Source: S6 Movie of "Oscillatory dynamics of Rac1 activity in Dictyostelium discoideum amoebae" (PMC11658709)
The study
The authors film living, unstimulated vegetative amoebae of Dictyostelium discoideum to follow where the active, GTP-bound form of the small GTPase Rac1 is found over time, and compare the recordings with a reaction-diffusion model of Rac1 and its regulators.

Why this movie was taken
It is one of a set of example recordings used to describe and classify how active Rac1 is distributed in single cells. The cell is from the AX2 strain and stably expresses the fluorescent probe DPAKa(GBD)-DYFP, which binds specifically to Rac1-GTP; brighter signal means more probe bound to active Rac1. There is a single panel with one fluorescence channel, shown in grey. The images are from a confocal laser scanning microscope and show an optical section about 1 µm thick through a cell that is typically 5–10 µm thick. The clock printed at top left runs from 0 to 227.04 s over 133 frames, so about 1.7 s apart. No scale bar is visible in the frames shown.

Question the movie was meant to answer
Where in the cell is active Rac1 found, and does its distribution change over the recording, and if so, how?

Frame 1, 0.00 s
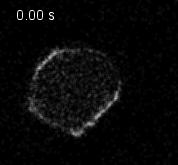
Rac1 in this amoeba is a membrane-anchored switch: GEFs load it with GTP, GAPs return it to the GDP form, and in other work GDI is known to hold inactive Rac1 in the cytosol, a pool that can supply any part of the membrane. Active Rac1 drives actin assembly through Scar/WAVE and Arp2/3 at protrusions, and in Dictyostelium it also binds DGAP1–cortexillin complexes, which are thought to restrain that assembly (PMC13299636) and lie mainly at the rear and flanks, away from active Rac1, in a companion recording of a polarised cell. The DPAKa(GBD) probe reports only Rac1-GTP, so the recording asks whether a cell with no external cue settles on one active domain, or builds several that move, compete or alternate.

At the start, the cell has already broken symmetry. Rac1-GTP is concentrated in two long cortical arcs on roughly opposite sides of a rounded cell, with weaker stretches between them and one stretch of membrane nearly empty of probe. One arc ends in a small bump that is also rich in probe, possibly a nascent protrusion or a ruffle. The interior carries only dim, grainy signal, as expected for unbound probe in the cytosol. A single frame cannot show whether these two domains are stable, travelling or about to exchange strength.

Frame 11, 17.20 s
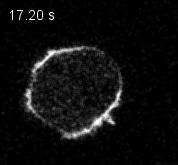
The cell shows more Rac1-GTP in both opposing domains at once, without either one travelling. Each arc stays in place while its probe signal rises, most clearly after about 8 s, and spreads somewhat along the neighbouring membrane. Part of this rise is probably not activation: the interior also brightens by about 30% by 12–15 s, the nearly empty stretch brightens in proportion, and the cell's outline in the section grows by about a sixth, as a focus shift or spreading would produce. A third patch on the flank between the arcs gains most, more than doubling, so local activation is most convincing there. GEF-driven positive feedback, fed by cytosolic inactive Rac1, would probably do this. Both arcs gaining together gives no sign that one is winning a competition for that pool.

At the lower domain, the indentation beside the early bump fills out into a smooth, probe-rich edge, consistent with Rac1-driven actin pushing the membrane outward. A thin spike, perhaps a filopodium or ruffle edge, shows first as a faint spot off the membrane and only later joins the cortex, so it probably moved into the optical section.

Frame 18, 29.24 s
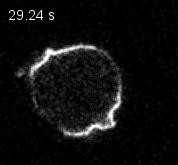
The cell is now resolving three Rac1-GTP patches into two. The flank patch that had been strengthening holds until about 21 s, then fades, most steeply between about 24 and 26 s, leaving a weak, patchy stretch that has also drawn slightly inward. The two opposing domains stay put and remain strong, and the upper one extends somewhat along the membrane away from the lost patch. GAP-driven hydrolysis outpacing GEF activity there probably switched the patch off, releasing Rac1 to the cytosolic pool. Competition for that pool would fit, but one loss does not prove it, and movement of the membrane out of the optical section could contribute.

In the lower domain, the spike broadens into a folded, probe-rich projection, then by 29 s into a blunt protrusion with dim cytosol inside. This favours a ruffle or small pseudopod over a filopodium, probably pushed out by Scar/WAVE–Arp2/3 actin. A faint spot beyond the upper domain may be another projection entering the section.

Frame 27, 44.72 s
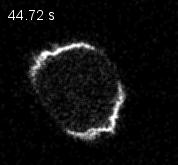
The cell is sharpening a two-ended Rac1-GTP pattern. Both opposing domains stay strong, while the weak probe signal on the flanks between them falls further, first on the side where the third patch died, where it has roughly halved by about 36 s. On the opposite flank, the upper domain at first creeps along the membrane until only a short, weak gap separates it from the lower domain at about 34–38 s. It then retreats past its starting point by 43–45 s, and that flank loses probe too. Sustained GEF-driven feedback inside each domain, with GAP activity dominating outside, would probably restore such boundaries. The two domains neither merge nor draw each other down, so any competition between them is slow or balanced.

Both active ends are ruffling. The spot beyond the upper domain brightens, then joins the cortex by about 34–38 s, supporting a projection entering the section, and that edge becomes thicker and frayed. At the lower domain, the indentations beside the protrusion flatten and a second, fainter layer appears outside the membrane, probably a fold. The flanks draw in slightly, elongating the cell between the domains, consistent with Rac1-driven actin pushing at both ends.

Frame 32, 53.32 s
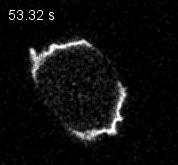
The cell is keeping its two-ended Rac1-GTP pattern while reshaping the membrane inside each domain. Both domains hold their places and strength and the flanks stay nearly empty of probe, so neither end is winning. Only the tip of the lower domain beside the more depleted flank dims and shortens slightly after about 50 s, a small loss that probably reflects GAP activity at the boundary.

In the upper domain, the frayed corner resolves into a distinct projection: faint signal just off the cortex at 46 s joins it by 48 s, then sharpens into a bright, outward spike by 53 s. A nearby bump appears in the same way and becomes a shoulder. The lower domain grows a small spur from about 51 s. These are probably ruffle edges or small protrusions driven by Scar/WAVE–Arp2/3 actin, though folds sliding into the thin section would also look this way. New projections arise within existing active domains, consistent with local Rac1 activity favouring protrusion there.

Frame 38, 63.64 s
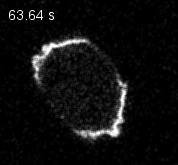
The cell keeps Rac1-GTP in the same two opposing domains, with both flanks still nearly free of probe, while it remodels the protrusions inside them. This persistence, now through several rounds of ruffling, suggests that the domains outlast individual projections. GEF-driven feedback probably keeps renewing Rac1-GTP across each domain as single ruffles come and go.

At the upper domain, the spike stays nearly unchanged until about 60 s, then shortens and broadens within two frames into a blunt, probe-rimmed bulge. Over the same few seconds, the neighbouring cortex thickens and a second knob rises beside the shoulder, leaving a notch between them. Rapid Arp2/3 actin turnover could fold the spike back while a new ruffle grows, although a tilting fold crossing the thin section would look similar.

The lower domain's corner thickens into a rounded knob, and a small kink forms at the domain's upper end from about 60 s. Its other tip shortens slightly further, continuing the earlier boundary loss.

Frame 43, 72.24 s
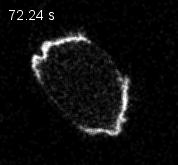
The cell maintains both Rac1-GTP domains while the protrusions inside them open out or flatten, so active Rac1 is still held regionally rather than at individual ruffles. In the upper domain, the thickened, knobby cortex resolves by about 67 s into two probe-rimmed shoulders separated by a sharp step, which then persists. Actin pushing on both sides of a lagging stretch of membrane could produce this, as could folds leaving the section.

At the lower domain, the corner knob thins into a smooth, rounded edge by about 70 s, whereas the small spur beside it remains. The kink at the other end grows outward and, by 70–72 s, overhangs the weakly labelled flank membrane, probably as a ruffle or small protrusion at the domain boundary. The opposite tip retreats slightly more. The once-patched flank and its opposite stay weak and fairly straight, keeping the cell elongated between its active ends; neither domain is clearly gaining at the other's expense.

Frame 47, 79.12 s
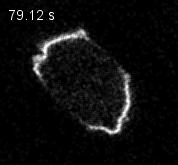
The cell keeps both Rac1-GTP domains but smooths the cortex inside them, another sign that active Rac1 is maintained regionally while individual ruffles turn over. At the lower domain, the overhanging kink is still forked at 74 s, then merges by about 76 s into one continuous, rounded edge as the neighbouring membrane comes level with it. The adjoining cortex bows outward, probably pushed by Arp2/3 actin. The small spur fades to a faint spot beside the membrane, so it is either collapsing or leaving the section.

In the upper domain, the cortex at the end nearest that kink rises into a peaked projection by about 77 s, where only faint signal lay off the membrane before. The larger shoulder rounds off, and the smaller one becomes dimmer and more compact, although the step between them persists.

The lower domain's far tip shortens further and its membrane draws inward. GAP activity probably dominates at this boundary, but the loss remains local and neither domain is taking over.

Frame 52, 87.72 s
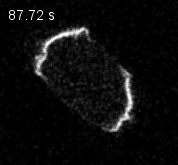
The cell still keeps two opposing Rac1-GTP domains, but the lower one is being cut back from one side. Its already shrinking tip dims from about 81 s and by 88 s has lost a stretch equal to about 7% of the cell's outline. Its other end holds its place, with only a faint wisp of probe coming and going along the neighbouring flank, so the domain is shortening and not travelling. Inactivation by GAPs probably exceeds GEF-driven loading at the receding boundary, and membrane leaving the section could add to the loss. The upper domain does not brighten as the lower one shrinks, so competition for inactive Rac1 is not evident.

The lower spur did not collapse for good, as I had suggested it might: it reattaches and sharpens by 84 s, then broadens into a frayed shoulder, probably a ruffle re-entering the section or regrowing.

In the upper domain, the step between the shoulders becomes shallower as the smaller shoulder flattens. The peak at the opposite end becomes a rounded, probe-rimmed bulge, probably through continued actin pushing.

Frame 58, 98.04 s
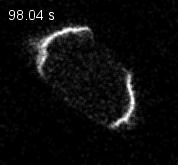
The cell keeps both Rac1-GTP domains, and the lower one settles at its shorter length. The tip that had been receding now stays in place, although the membrane there draws inward, and the wisp on the opposite flank becomes diffuse from about 89 s and is barely visible by 98 s. The domain's centre stays strong and bows slightly outward. GEF loading inside and GAP activity outside have probably come back into balance at its boundaries.

The lower spur opens into a small, dim-centred loop outside the cortex at about 93–96 s, then blurs, probably as a ruffle folding and leaving the section. In the upper domain, the shoulders merge into a steadier edge by about 91 s, then faint probe signal spreads outside it and the cortex there looks double-layered, suggesting a new ruffle. At the domain's other end, the bulge broadens slightly outward, probably under continued actin pushing.

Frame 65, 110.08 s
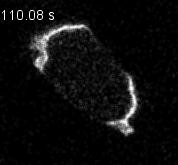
The cell keeps Rac1-GTP in two opposing domains and ruffles strongly at the outer corner of each, while both flanks stay nearly empty of probe. In the upper domain, the double-layered cortex separates into two projections: a diffuse, fan-like one and, from about 103 s, a compact knob that swells by 108–110 s into a small loop with a dimmer centre. The membrane between them lags as an indentation, while the rest of the arc stays smooth and strong, so active Rac1 alone does not dictate where a ruffle forms. Scar/WAVE–Arp2/3 actin probably drives both projections. The loop could be a folded ruffle or, as axenic Dictyostelium often makes, a macropinocytic cup; one section cannot tell cytosol from enclosed medium.

The lower domain's blurred spur sharpens by about 101 s and becomes a forked, probe-rich projection by 110 s, again regrowing or re-entering the section at the same site. The adjacent tip holds its position and ends as a thin, straight extension, so this boundary stays stable.

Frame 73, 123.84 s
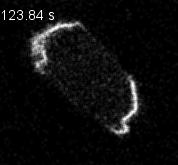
The cell holds Rac1-GTP in both opposing domains while the ruffle at each outer corner reorganises. In the upper domain, the indentation between the two projections does not fill in. It deepens into a pocket from about 115 s, with Rac1-GTP along its base and both lips. By 124 s the fan-like lip has a firmer outer edge, and faint signal spans part of the pocket's mouth. The shape fits a macropinocytic cup better than it did before, with Arp2/3 actin probably raising the lips, but overlapping ruffles remain possible and no closure is visible.

In the lower domain, the forked projection rounds up by about 119 s while the straight tip inside it fades. By 124 s a hooked, probe-rich rim bounds a dim interior, joined to the main arc at a sharp notch. The cell edge has probably advanced here as cytosol filled a small pseudopod, although a cup or a fold leaving the section could look similar.

The upper domain's opposite end shortens slightly, so its boundary is being trimmed without a shift in overall balance.

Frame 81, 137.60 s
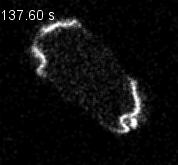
The cell keeps Rac1-GTP at both ends, but the balance is moving toward the lower one. From 124 to 138 s, cortical probe signal falls by about a quarter in the upper half of the cell and rises by about 40% in the lower half. Competition for a shared pool of inactive Rac1 would fit this exchange, although folded membrane entering the section also adds signal below.

The upper domain is beginning to split as its outer corner fills out. The fan-like ruffle resolves by about 131 s into a rounded bulge beside a shallow bay, probably because cytosol filled it behind advancing Arp2/3 actin. From about 132 s the bulge's edge loses probe, leaving a thin, dim stretch between two strong segments by 138 s. Local GAP activity could cause this, as could membrane tilting out of the section. The pocket opened into this bay without closing, which weakens my earlier macropinocytic-cup reading there.

At the lower domain, the notch beside the small pseudopod deepens into a probe-lined pocket. A separate bright spot appears at its mouth by 136 s and enlarges by 138 s, probably a ruffle or cup lip entering the section; a macropinosome may be forming, but the pocket has not visibly sealed.

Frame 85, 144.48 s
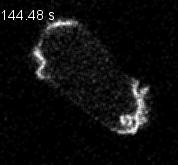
The cell is probably internalising a macropinosome within the lower Rac1-GTP domain. The bright spot at the pocket's mouth joins the arc by 139 s and extends toward the opposite lip, nearly closing the mouth by about 141 s. By 144 s a small probe-rimmed ring lies inside a continuous outer arc. Arp2/3 actin at the lips probably drove this, and the vesicle would initially keep Rac1-GTP from its parent membrane. This strengthens the cup reading here, but one section cannot show whether the ring has sealed or still connects to the surface above or below.

Farther along the same domain, a projection branches outward from about 141 s and brightens, while diffuse signal spreads outside the arc, so new ruffling accompanies the closure.

In the upper domain, the dim stretch persists and widens as the neighbouring segment shortens. The split is now less likely to be momentary, with GAP activity probably dominating there, although membrane tilt remains possible. The exchange between the ends continues: compared with 124 s, the upper half of the cell now carries about 40% less cortical signal and the lower half about 70% more, partly on folded and internalised membrane. That is the clearest sign so far that the two domains may compete.

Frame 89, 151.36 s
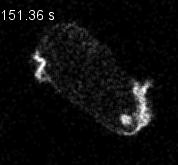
The cell keeps its Rac1-GTP balance tipped toward the lower end, now because the upper domain goes on losing. The upper split resolves by loss: the segment beyond the dim stretch is still clear at 146 s, drops sharply by 148 s and is almost gone by 151 s, leaving only the folded outer corner strong. The membrane outline there remains visible and draws in only slightly, so leaving the section is a less likely explanation than GAP-driven inactivation. The lower domain has stopped gaining since about 146 s, so this last loss is not matched by a rise there, even though released Rac1 could reach it through the cytosol.

In the lower domain, the ring stands apart from the arc by 146 s, then contracts into a compact, probe-rich body by 148–151 s. This supports a sealed macropinosome still carrying Rac1-GTP, either shrinking or moving so that the section grazes its wall. The arc beneath it thins and rounds off, while the outer corner thickens and the branch extends into a fork, probably as ruffling continues.

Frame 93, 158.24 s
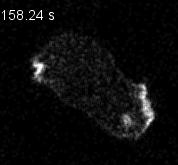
The cell is now trimming Rac1-GTP at both ends. In the lower domain, the arc beneath the macropinosome breaks up from about 153 s and is nearly bare by 158 s, although its outline remains, and the lower half of the cell loses about 40% of its cortical signal. GAP activity probably dominates there, leaving active Rac1 along the outer side.

The macropinosome stays compact and bright until about 155 s, then begins to dim in place; at 158 s it is also blurred, which one frame of slight defocus could exaggerate. This fits Rac1 inactivation and loss of the coat: in other work, released Dictyostelium macropinosomes keep an actin coat and PIP3 only briefly (PMC7614961). The vesicle could also be leaving the section.

In the remaining arc, the fork's inner arm fades and its outer arm shortens, while the thick, double-layered corner resolves by 158 s into a single angular edge, probably as ruffles collapse or merge. The upper domain's folded corner shortens into a tight, still strong patch, and the neighbouring membrane that lost Rac1-GTP draws inward, consistent with lost protrusive support and cortical contraction.

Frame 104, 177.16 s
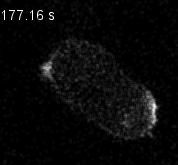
The cell is losing Rac1-GTP at both ends, and the upper domain weakens first. Its folded corner tightens by about 162 s, shrinks, then dims sharply by 169 s as the membrane draws inward. A weaker, pointed patch remains at 177 s, with faint arms along the cortex, so the domain is not extinguished. The lower arc is still sharp at 169 s, which argues against a simple focus shift. GAP activity probably exceeds GEF loading at both ends, with no sign that one is gaining what the other loses.

In the lower domain, the thick, angular cortex smooths into a single thin line by 169 s, probably as ruffles collapse. The arc then shortens from both ends and dims, while its remaining membrane bows slightly outward. The cell's outline in the section also shrinks, by nearly a tenth, consistent with lost protrusive support or with the cell rounding out of the plane.

The macropinosome is compact again at 160–162 s but dimmer than before, then fades steadily, to about half its peak by 167 s and a trace by 177 s. Rac1 inactivation with coat loss still fits, as would drift out of the section.

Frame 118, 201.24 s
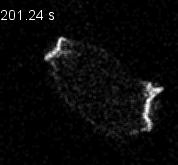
The cell is rebuilding Rac1-GTP at both ends, one after the other, so the decline I described was temporary. The lower domain recovers first. Its arc strengthens from about 181 s and is a strong, continuous band by 189 s, while the upper patch keeps fading and is nearly gone by 193 s. A faint, broad signal then appears on the cortex beside the old upper patch, and by 198 s it is a sharp, strong arc. GEF-driven feedback probably re-ignited Rac1 on neighbouring membrane instead of reviving the same spot. The staggered timing argues against a simple focus change. The lower domain stays strong during this rise, so strict winner-takes-all competition is unlikely.

The lower membrane changes from bowed outward to straight, then concave between raised ends, and one end grows from 193 s into a forked projection. The upper arc also kinks inward by 201 s. Both shapes could be early macropinocytic cups, with Arp2/3 actin raising the lips, or ruffles. The earlier macropinosome's trace is lost by about 186 s.

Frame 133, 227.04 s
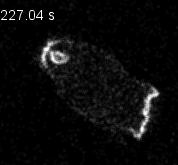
The cell is drinking through its re-ignited upper domain: the inward kink proves to be a macropinocytic cup. The pocket deepens to a sharp V by about 210 s, with Rac1-GTP along both walls and both lips, and its base widens by 213 s. The lips converge by about 218 s, and by 224 s a probe-rimmed ring hangs from a continuous outer arc. At 227 s a thin gap separates them, so the macropinosome has probably sealed and pinched off, still carrying Rac1-GTP, though a connection outside the section cannot be excluded. Arp2/3 actin probably raised the lips, and Rac1 stays active on the new surface they leave behind.

The lower domain stays strong throughout, but its concavity never closes, so my cup reading there is not supported. Its forked end collapses to one hooked edge, and a small hook forms at the other. A faint flank patch appears and fades without growing. Rac1-GTP ends as it began, in two opposing domains, after partial loss and staggered recovery, with no lasting winner.

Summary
Rac1 switches between an active, membrane-bound GTP form and an inactive form, which other work places largely in the cytosol. In this unstimulated cell, active Rac1 gathered in two cortical domains on roughly opposite sides. Both brightened by 17 s, partly because the whole section did, and a third flank patch faded by 29 s. The two domains then persisted while ruffles inside them grew and collapsed, and the rounded cell became about twice as long as wide along the axis joining them (by 110 s). The lower domain was cut back at one end (79 to 88 s). Local GEF-driven feedback probably renewed each domain, with GAP activity dominating on the flanks.

From 124 to 144 s the balance tipped: the upper half lost about 40% of its cortical signal while the lower gained about 70%, partly on folded membrane, and enclosed a probable macropinosome. Much of the upper domain was off by 151 s. Both domains then weakened until 177 s. The lower recovered by 189 s; the upper nearly vanished by 193 s, then re-ignited on neighbouring cortex by 198 s. That new domain formed a cup and an internal ring by 227 s. Arp2/3 actin, not labelled here, probably drove the ruffles and cups.

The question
Active Rac1 is found mainly in two opposing cortical domains at the ends of the cell's long axis, with little on the flanks and, transiently, on internalised membrane. Strength and extent change: three patches become two (17 to 29 s), the ends exchange signal (124 to 144 s), both decline (151 to 177 s) and both recover (by 198 s, still present at 227 s). Orientation hardly does: the axis joining the domains stays within about 30°, whereas it turns by about 145° in the study's recording of a rotating pair. Neither domain travels around the cell or lastingly replaces the other, so this is a stationary two-ended pattern with fluctuating ends. The movie answers how only partly: GEF, GAP and inactive Rac1 are unseen, one thin section misses most of the cortex, and one recovery cannot establish a regular oscillation.

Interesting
1. The lower macropinosome kept its Rac1-GTP for about 10 s after its ring formed, then faded steadily, to half by about 167 s and to background by about 182 s. Rac1 may be inactivated on the vesicle after sealing, much as released macropinosomes lose actin and PIP3 in other work (PMC7614961); moderately sure, since it could have drifted out of the section. Fast volumetric imaging with a fluid-phase dye and an actin marker would test this.

2. The upper domain recovered beside its last active patch (193 to 198 s), on the side that had lost Rac1-GTP by about 151 s. Recently active cortex may be briefly refractory, through lingering GAP or depleted GEF, while cortex silent for some 45 s can fire again. This is tentative, from one event. Mapping re-ignition sites across many cells, with tagged GAPs and localised optogenetic Rac1 activation, would test it.

3. The flanks stayed nearly probe-free as the cell elongated. In other work, Rac1-GTP also binds DGAP1–cortexillin complexes (PMC13299636), and in a companion recording of a polarised cell DGAP1 marks the membrane away from the probe's domain. The flanks may therefore hold Rac1-GTP that the probe cannot reach, or simply little of it. The low signal is clear, the explanation speculative. Imaging both probes in two-ended cells, and comparing DGAP1-null cells, would test it.

